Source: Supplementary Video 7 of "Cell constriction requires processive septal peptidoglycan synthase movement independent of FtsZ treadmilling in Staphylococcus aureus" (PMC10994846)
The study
The authors track single molecules of division proteins in live Staphylococcus aureus, a round bacterium, and ask what governs their movement and the closing of the septum (the new cross-wall).

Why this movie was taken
It compares strains with normal FtsZ and strains with FtsZ(T111A), a GTPase point mutation introduced to impair FtsZ treadmilling. Columns, left to right: COL, COL FtsZ(T111A), JE2, JE2 FtsZ(T111A); COL and JE2 are two methicillin-resistant strains. Top row: FtsW-HT (a septal peptidoglycan synthase). Bottom row: HT-DivIB (its putative activator). Halo-tagged proteins are sparsely labelled with JF549, so bright spots are meant to be single molecules. EzrA-sGFP, shown in the same layout at the end (printed 180 s), labels the division site. Coloured lines are tracks, blue (0 s) to red (180 s). Cells were grown at 30 °C. Each image is a projection of 3 epifluorescence planes, 3 s apart, for 3 min. Scale bar 2 µm.

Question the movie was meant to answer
How do FtsW and DivIB molecules move at the division site, and does this differ between normal and mutant FtsZ?

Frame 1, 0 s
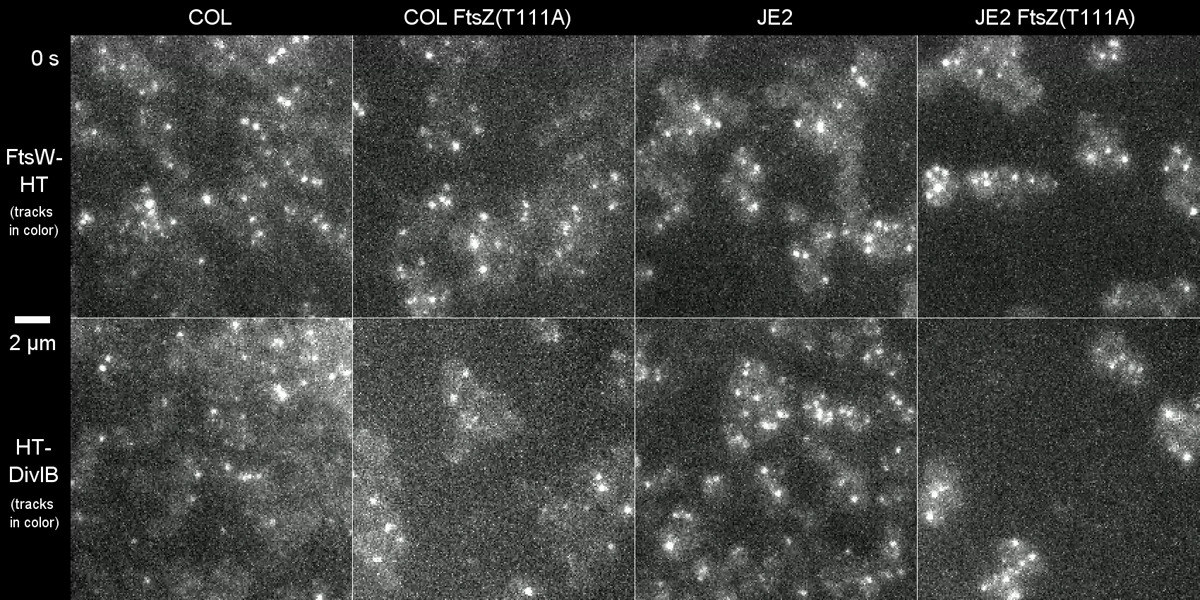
Each S. aureus cell divides by building a cross-wall inward from a ring at mid-cell. FtsZ filaments under the membrane treadmill, gaining subunits at one end and losing them at the other, and help organise the division machinery. FtsW, a membrane protein, polymerises septal peptidoglycan from lipid II; DivIB, whose main domain lies outside the membrane, is thought to help activate it as part of a larger complex.

The experiment asks what carries these proteins around the septum. In other bacteria, some synthases are pulled along or guided by treadmilling FtsZ, while others move by inserting wall material. If treadmilling sets the pace, FtsZ(T111A) should slow FtsW and DivIB; if synthesis drives them, their speed should largely survive the mutation. Similar motion of the two proteins would fit a shared complex.

At 0 s, both proteins are present as discrete spots in all four strains, over a dim haze of clustered cells that may include rapidly diffusing, out-of-focus or background signal. A few spots form short rows, as in COL HT-DivIB, possibly septa seen edge-on, but EzrA is not yet shown to confirm this. The brightest spots may hold several molecules. Spot numbers also depend on labelling and cell density, and one frame cannot reveal motion.

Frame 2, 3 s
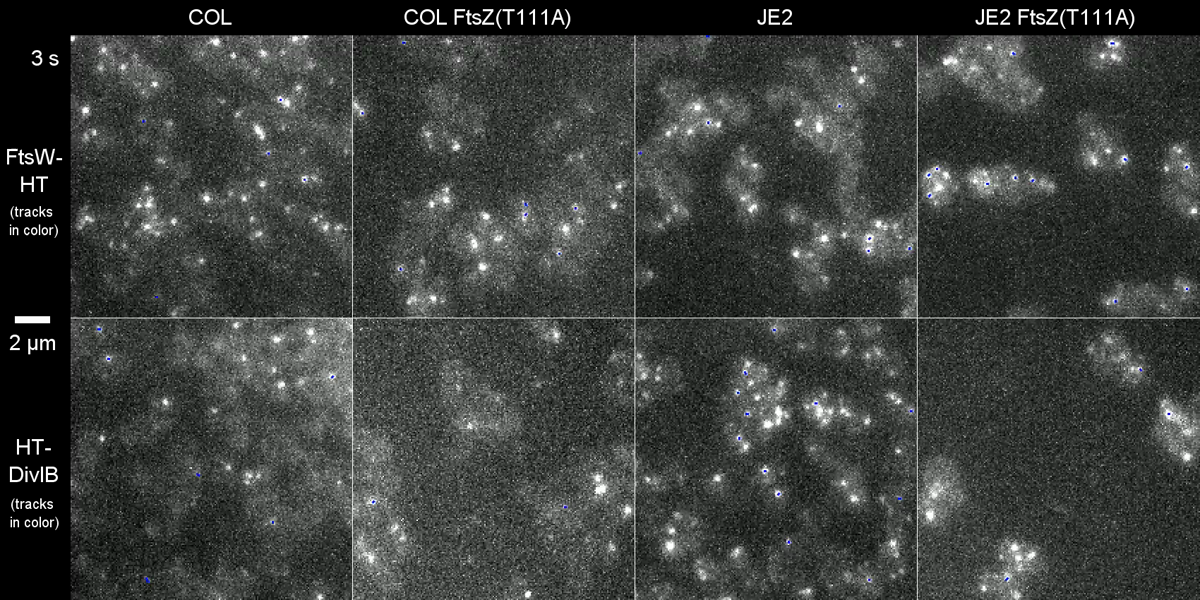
Many FtsW and DivIB molecules visible as spots stay almost in place over these 3 s: roughly half to nine in ten, depending on the panel, have a spot within about 0.2 µm of where one was, with normal or mutant FtsZ. So something is probably restraining them. A membrane protein diffusing freely would typically wander a few tenths of a micrometre or more in this time and blur or leave. Binding within the division complex, or to the wall being built, could hold them.

Other spots are lost or dim: two DivIB spots in one COL FtsZ(T111A) cluster disappear, and the brightest DivIB patch in COL shrinks and fades. Bleaching, unbinding followed by diffusion, or leaving focus could each explain this. The short DivIB row in COL contracts into a tighter group at the same site, so some of its molecules may have moved or been lost; this neither supports nor excludes a septum seen edge-on.

Tracks have begun on only some spots and are still dots. At tens of nanometres per second, directed motion would cover only about a pixel, so the strains cannot yet be compared.

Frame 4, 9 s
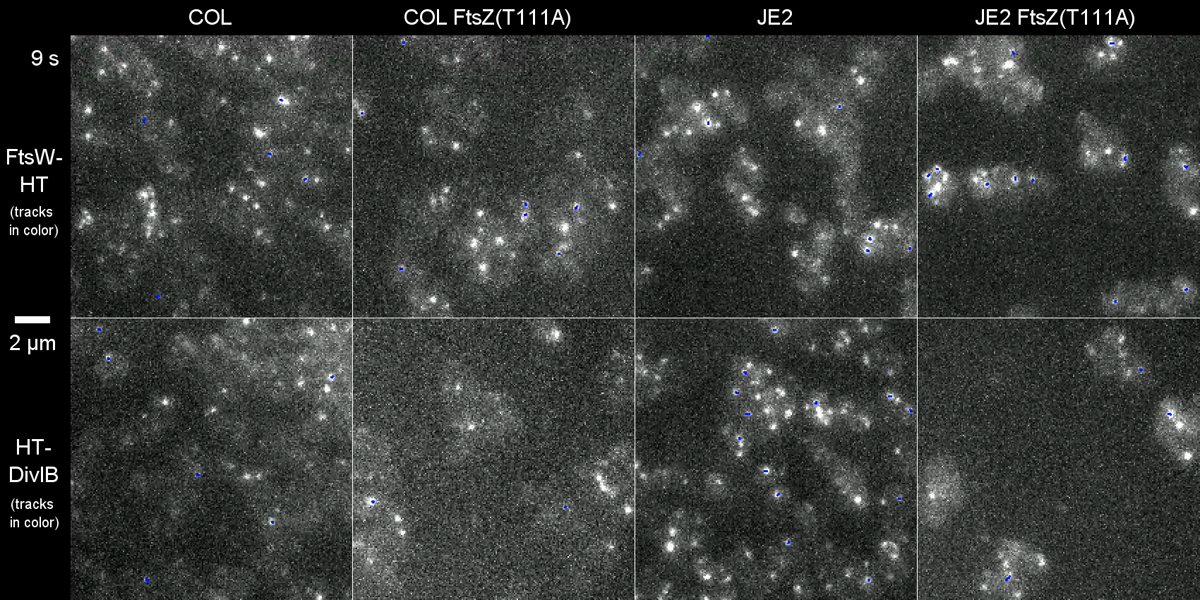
FtsW and DivIB seem to be in two states: some molecules are held for at least 9 s, while others appear, shift or vanish between 3 s samples. Tracked spots in all four strains have barely left their starting points, so they are still bound, probably in division complexes. This is partly selection, since only lasting spots can be followed.

Treadmilling FtsZ moves at roughly 30 nm/s in some bacteria, which would carry a passenger about 0.25 µm by now. These short tracks hint at slower motion even with normal FtsZ, although movement toward or away from the lens is hidden, and the mutant comparison remains open.

Around them, the COL DivIB haze and many untracked spots fade, through bleaching, unbinding or loss of focus. In COL, some FtsW spots now line up over about 2.5 µm, too long for one septum in a roughly 1 µm cell, so they probably belong to neighbouring cells.

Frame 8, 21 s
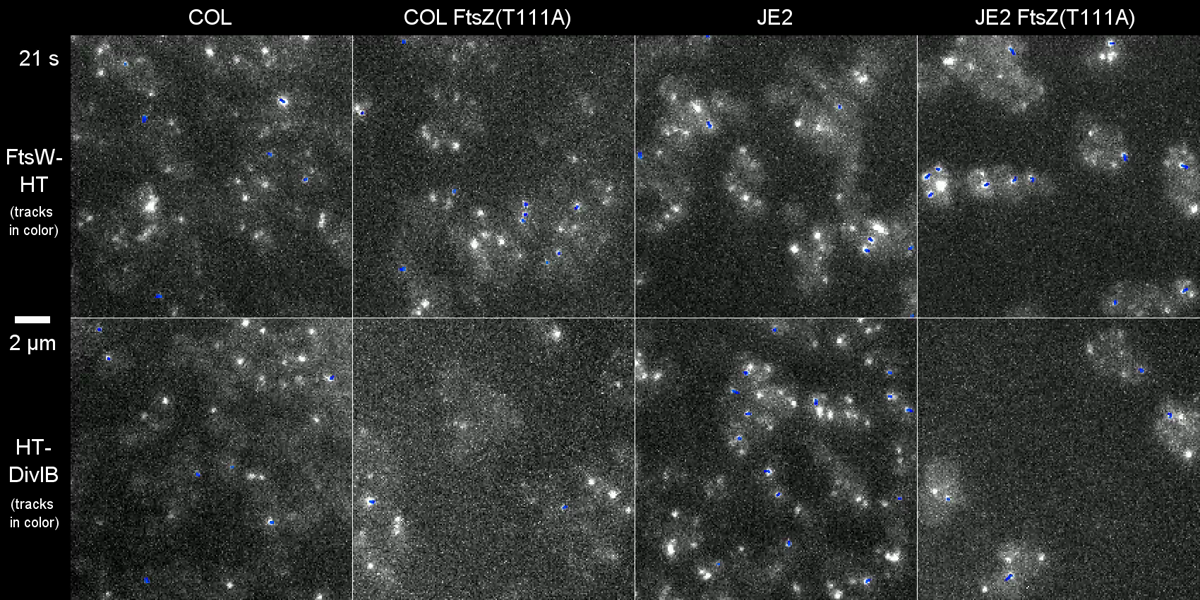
Some bound FtsW and DivIB molecules now seem to creep steadily: their tracks have lengthened from dots into short dashes, which fits slow directed travel better than free diffusion. The clearest are FtsW in COL, JE2 and JE2 FtsZ(T111A), and DivIB in COL FtsZ(T111A), JE2 and JE2 FtsZ(T111A). Displacements of roughly 0.1-0.3 µm in 21 s imply about 5-15 nm/s. Dashes in both mutant backgrounds show that this creep does not obviously require normal FtsZ GTPase activity, but so few short tracks cannot compare speeds. Other molecules remain dots, perhaps paused or moving along the optical axis.

New tracks begin in several panels, so molecules probably keep joining the held state. The mobile pool is still active: the COL FtsW row reshapes every 3 s and ends as a compact patch, while another row forms and shrinks nearby. This weakens my neighbouring-cells reading; such rows could be a few diffusing molecules caught at successive planes.

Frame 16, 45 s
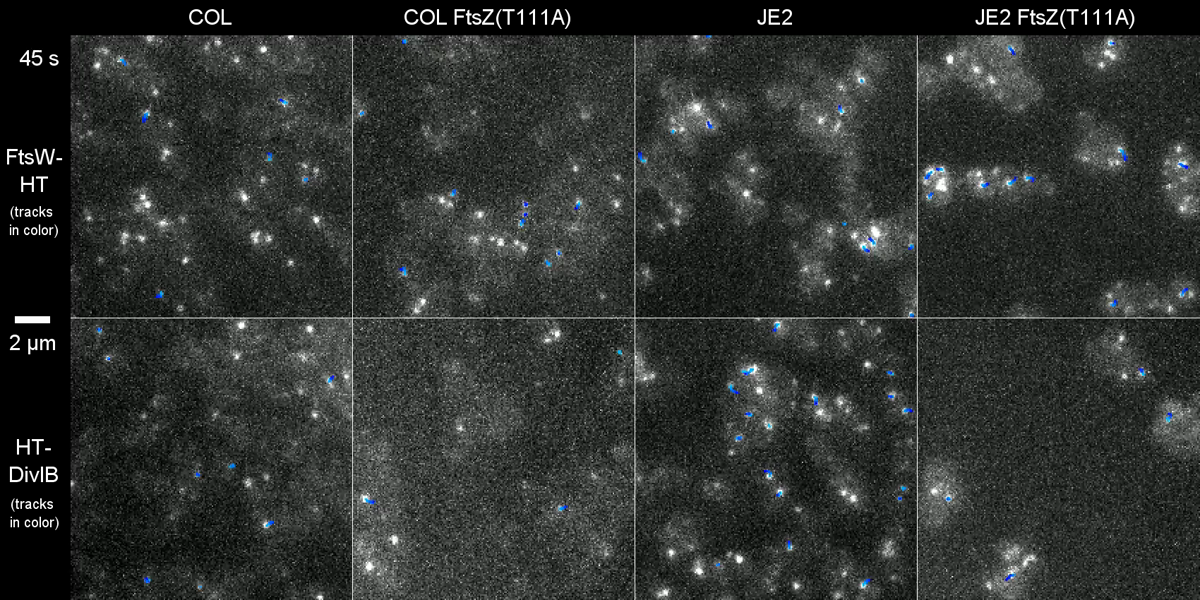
Some bound FtsW and DivIB molecules keep creeping slowly, over more than twice the earlier observation time. Several tracks have grown into dashes about 0.3-0.5 µm long, including FtsW in COL and DivIB in COL and JE2, giving net speeds near 10 nm/s. At 30 nm/s a passenger would have covered about 1.3 µm since 0 s. No single molecule has gone that far, though curvature around the ring shortens the projected path. This is what a complex paced by wall synthesis might do, but the tracks alone cannot identify the motor.

Both mutant backgrounds still show creep. In COL FtsZ(T111A) the DivIB dash lengthens and one FtsW molecule has covered about 0.4 µm, while other FtsW tracks there are shorter, so motion varies between molecules.

Unbound molecules probably still exchange around them: untracked DivIB spots in COL FtsZ(T111A) cluster, brighten and vanish within seconds, while a new track begins elsewhere in that panel.

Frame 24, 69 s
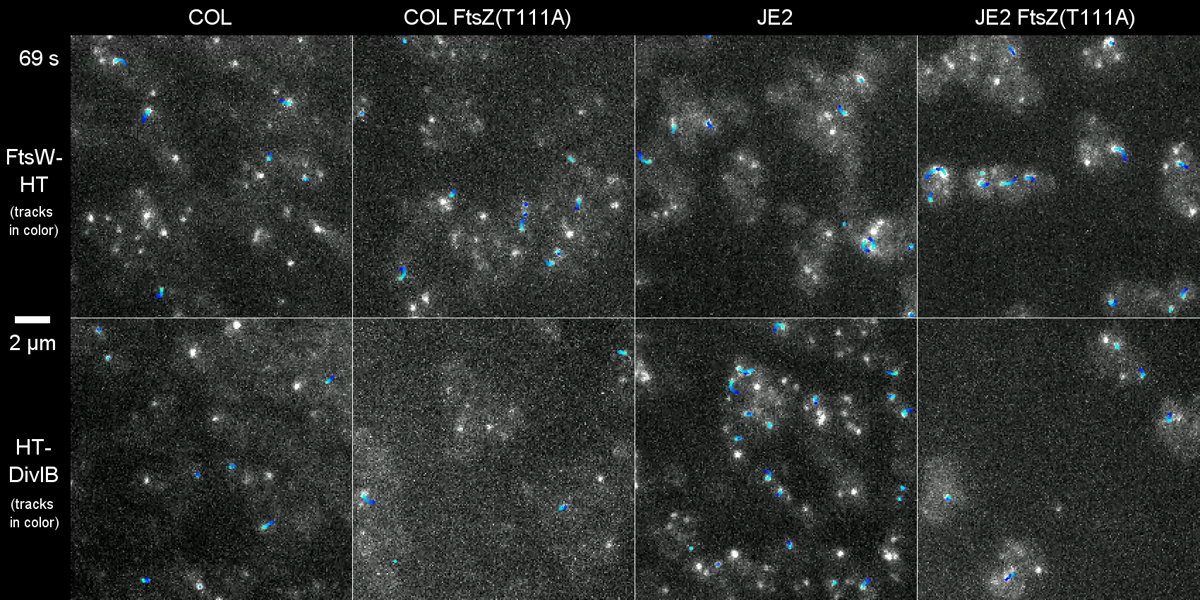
Bound FtsW and DivIB molecules keep creeping, and some paths now bend, as expected if a molecule is following the curved edge of a septum. The clearest case is in JE2, where two FtsW molecules that began on opposite sides of one ring turn in the same sense, so that their paths together outline a loop about 0.7 µm wide; one has gone roughly half-way round, near 15 nm/s. Synthases can therefore work at separate points of one septum at once, probably in separate complexes.

In COL FtsZ(T111A), an FtsW molecule that made a short dash by 45 s has drawn a hooked path of roughly 0.8 µm, so FtsW also travels in this mutant, at about 12 nm/s. DivIB in COL, and both proteins in JE2 with or without mutant FtsZ, also draw tracks of several tenths of a micrometre. That overlap favours a motor other than treadmilling, probably wall synthesis, but cannot exclude a modest speed difference.

Motion is still not uniform. Several DivIB molecules in COL remain dots, perhaps paused, held in inactive complexes or moving along the optical axis. Meanwhile the mobile pool keeps turning over: untracked DivIB in one JE2 cluster flares around 54 s and then dims, too briefly to be stable binding.

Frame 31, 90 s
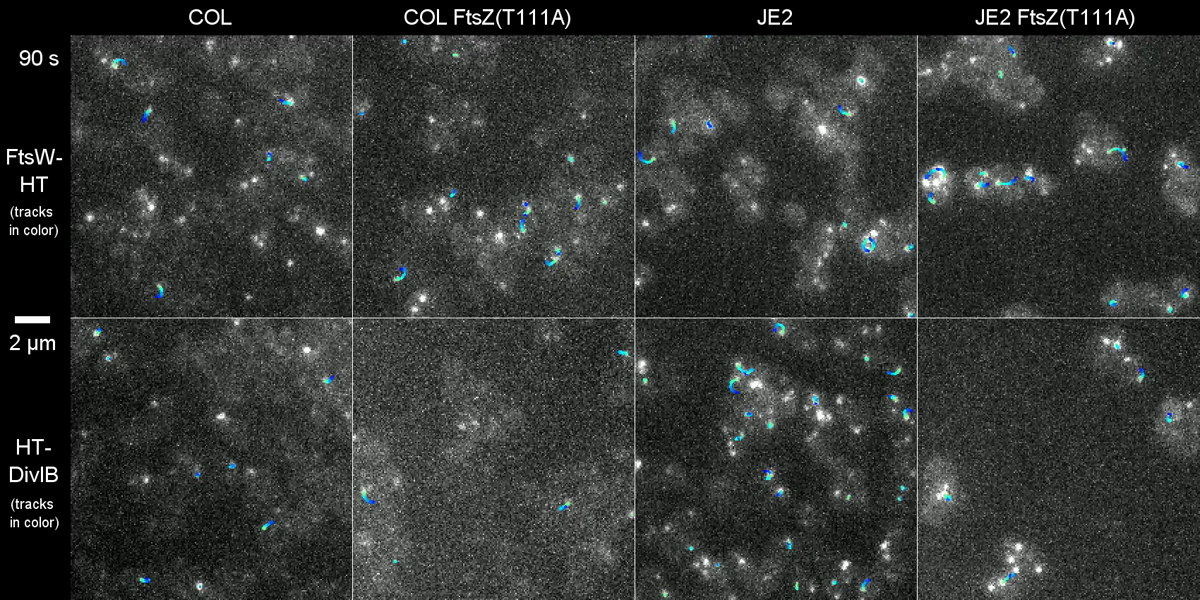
Bound FtsW and DivIB molecules continue to travel slowly, some for more than a minute, so each can stay engaged through many rounds of wall synthesis if synthesis is the motor. Among the longest paths are FtsW with mutant FtsZ: the hooked track in COL FtsZ(T111A) reaches about 1.1 µm, and one in JE2 FtsZ(T111A) sweeps a smooth arc of about 1.2 µm. Averaged over 90 s, both run near 12-13 nm/s. FtsW and DivIB in JE2 also trace short arcs, fitting travel around a septal ring. Treadmilling therefore still looks unlikely to set the pace.

An apparently stationary molecule can start to move: one DivIB molecule in COL barely shifted and stayed dim for about 75 s, but after 78 s its spot brightens and begins to advance. It may have resumed after a pause, or have been rounding the far side of a septum seen edge-on, where travel runs mostly along the optical axis, and now be crossing nearer focus. Two other DivIB dots in COL carry no recent time coding, so those molecules were lost or temporarily missed. Beside them, a pair of untracked DivIB spots stays almost still about 0.7 µm apart until about 84 s, then one vanishes and the other fades by 90 s, through bleaching or unbinding.

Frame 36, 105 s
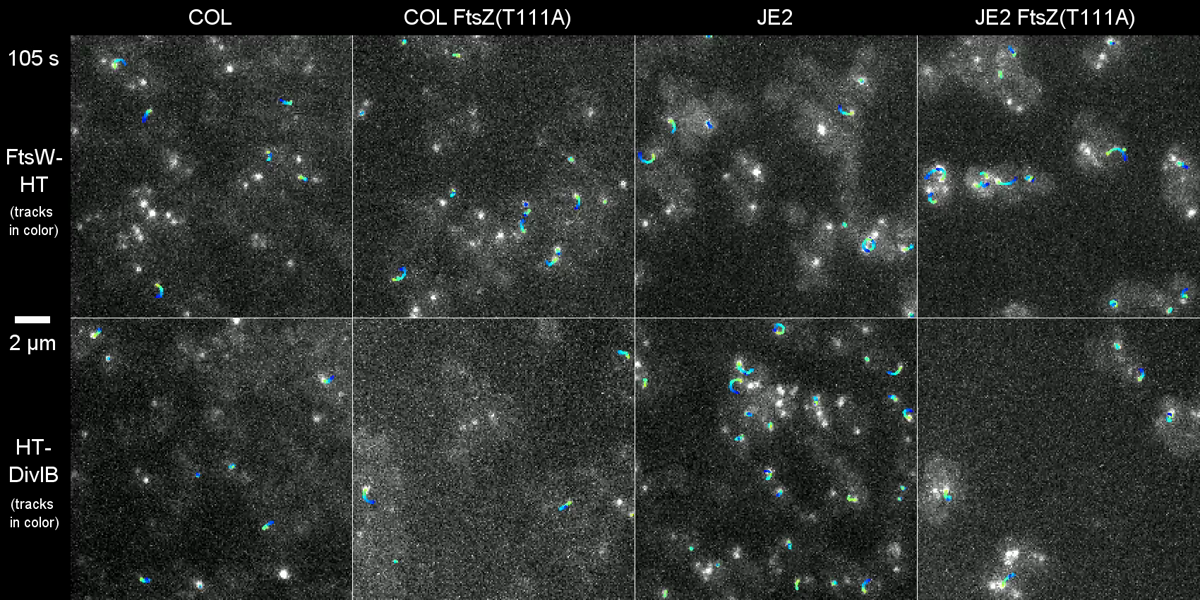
Bound FtsW and DivIB keep creeping, although 15 s at about 10 nm/s adds only about 0.15 µm, so most gains are small. Two FtsW tracks in COL gain short, recent tips, as do DivIB tracks in COL and COL FtsZ(T111A), one of which now bends. Normal and mutant FtsZ still show overlapping motion, which adds some support to a motor other than treadmilling but does not strengthen the speed comparison much.

Engagement also ends abruptly for some molecules. In COL, a bright untracked FtsW spot and an untracked DivIB spot each hold position for several seconds, then disappear between 93 and 96 s. The FtsW spot at the tip of one COL track disappears by 99 s, and that track stops growing. Sudden loss fits a single dye bleaching, or a molecule unbinding and diffusing away, so these track lengths give minimum engagement times. New DivIB spots appear elsewhere in COL, so molecules probably still exchange with the mobile pool.

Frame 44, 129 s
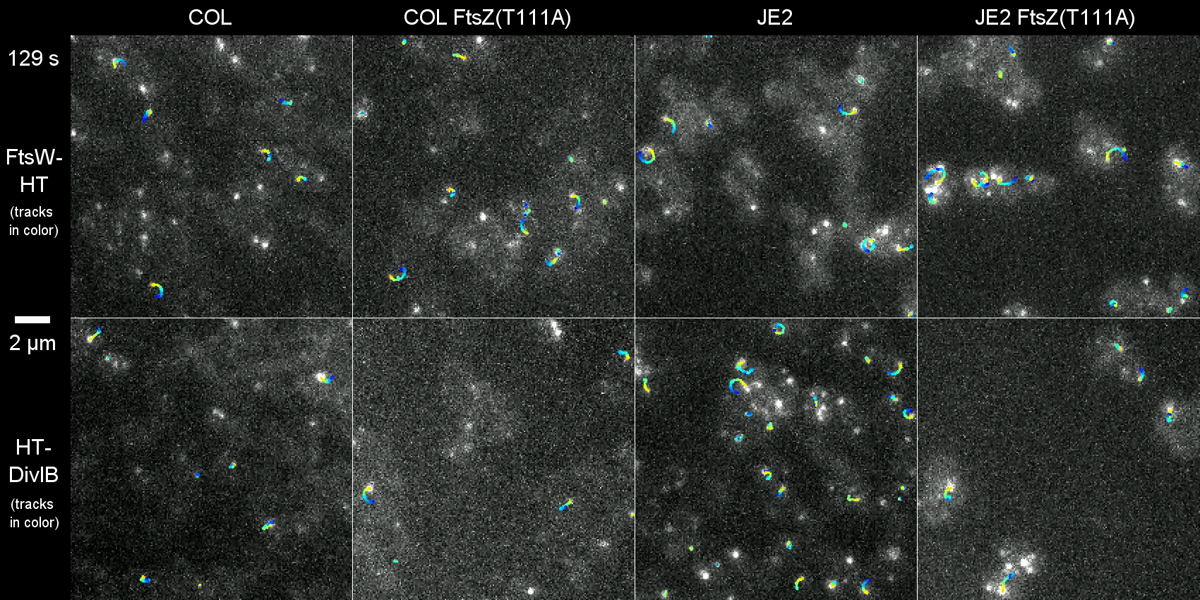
Bound FtsW and DivIB are still travelling slowly, and several molecules have now turned far enough to look as if they are circling a septum. An FtsW track in JE2 curls most of the way round a ring about 0.8 µm wide, and one in COL bends into a hook. With FtsZ(T111A), FtsW also curves in both backgrounds, as does DivIB in COL. Paths of roughly 1-2 µm in about two minutes put these molecules near 10-15 nm/s. Such long, one-way arcs fit processive wall synthesis better than random wandering, and the mutation does not visibly abolish them. EzrA is still needed to place them at division sites.

The DivIB molecule in COL that began to move after 78 s has now run about 0.7 µm in a nearly straight line, at about 12 nm/s, as circling on an edge-on septum would look. Another DivIB dot in COL, without fresh time coding at 90 s, gains it again while barely moving, so that molecule probably stayed bound but dim, paused or in an inactive complex. Nearby, the brightest untracked DivIB spot is lost, through bleaching or release.

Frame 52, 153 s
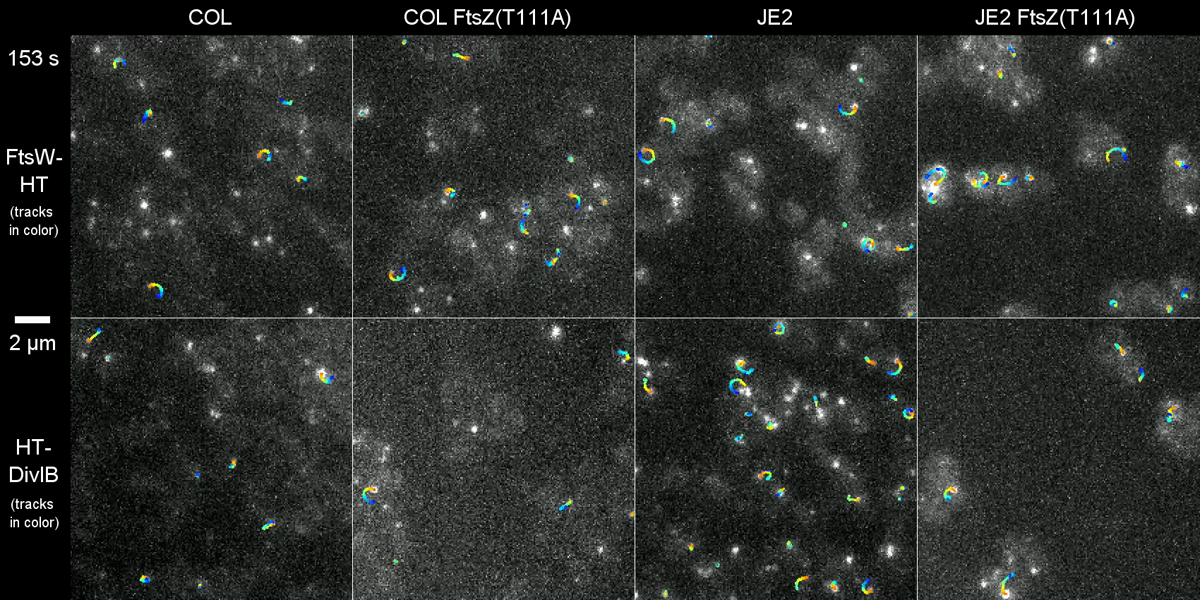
Bound FtsW and DivIB molecules keep circling slowly, and one has nearly completed a lap. The ring-like FtsW track in JE2 adds a late segment and almost closes, a path of about 2 µm in 153 s or roughly 13-15 nm/s, still below 30 nm/s. In COL, the FtsW hook near the middle of the field curls further round, and FtsW in COL FtsZ(T111A) bends towards a loop; DivIB arcs gain late tips in COL FtsZ(T111A) and JE2. Long circular travel with mutant FtsZ still favours synthesis as the motor, without excluding a modest slowing.

The slow DivIB molecule in COL that I thought paused or inactive has now drawn a short dash, so it can move, perhaps after a pause. Some other tracks have stopped growing, including one FtsW track in COL that ended by about 100 s and several DivIB tracks in JE2. The bright DivIB cluster in JE2 FtsZ(T111A) dims by 138 s, through bleaching, release or loss of focus.

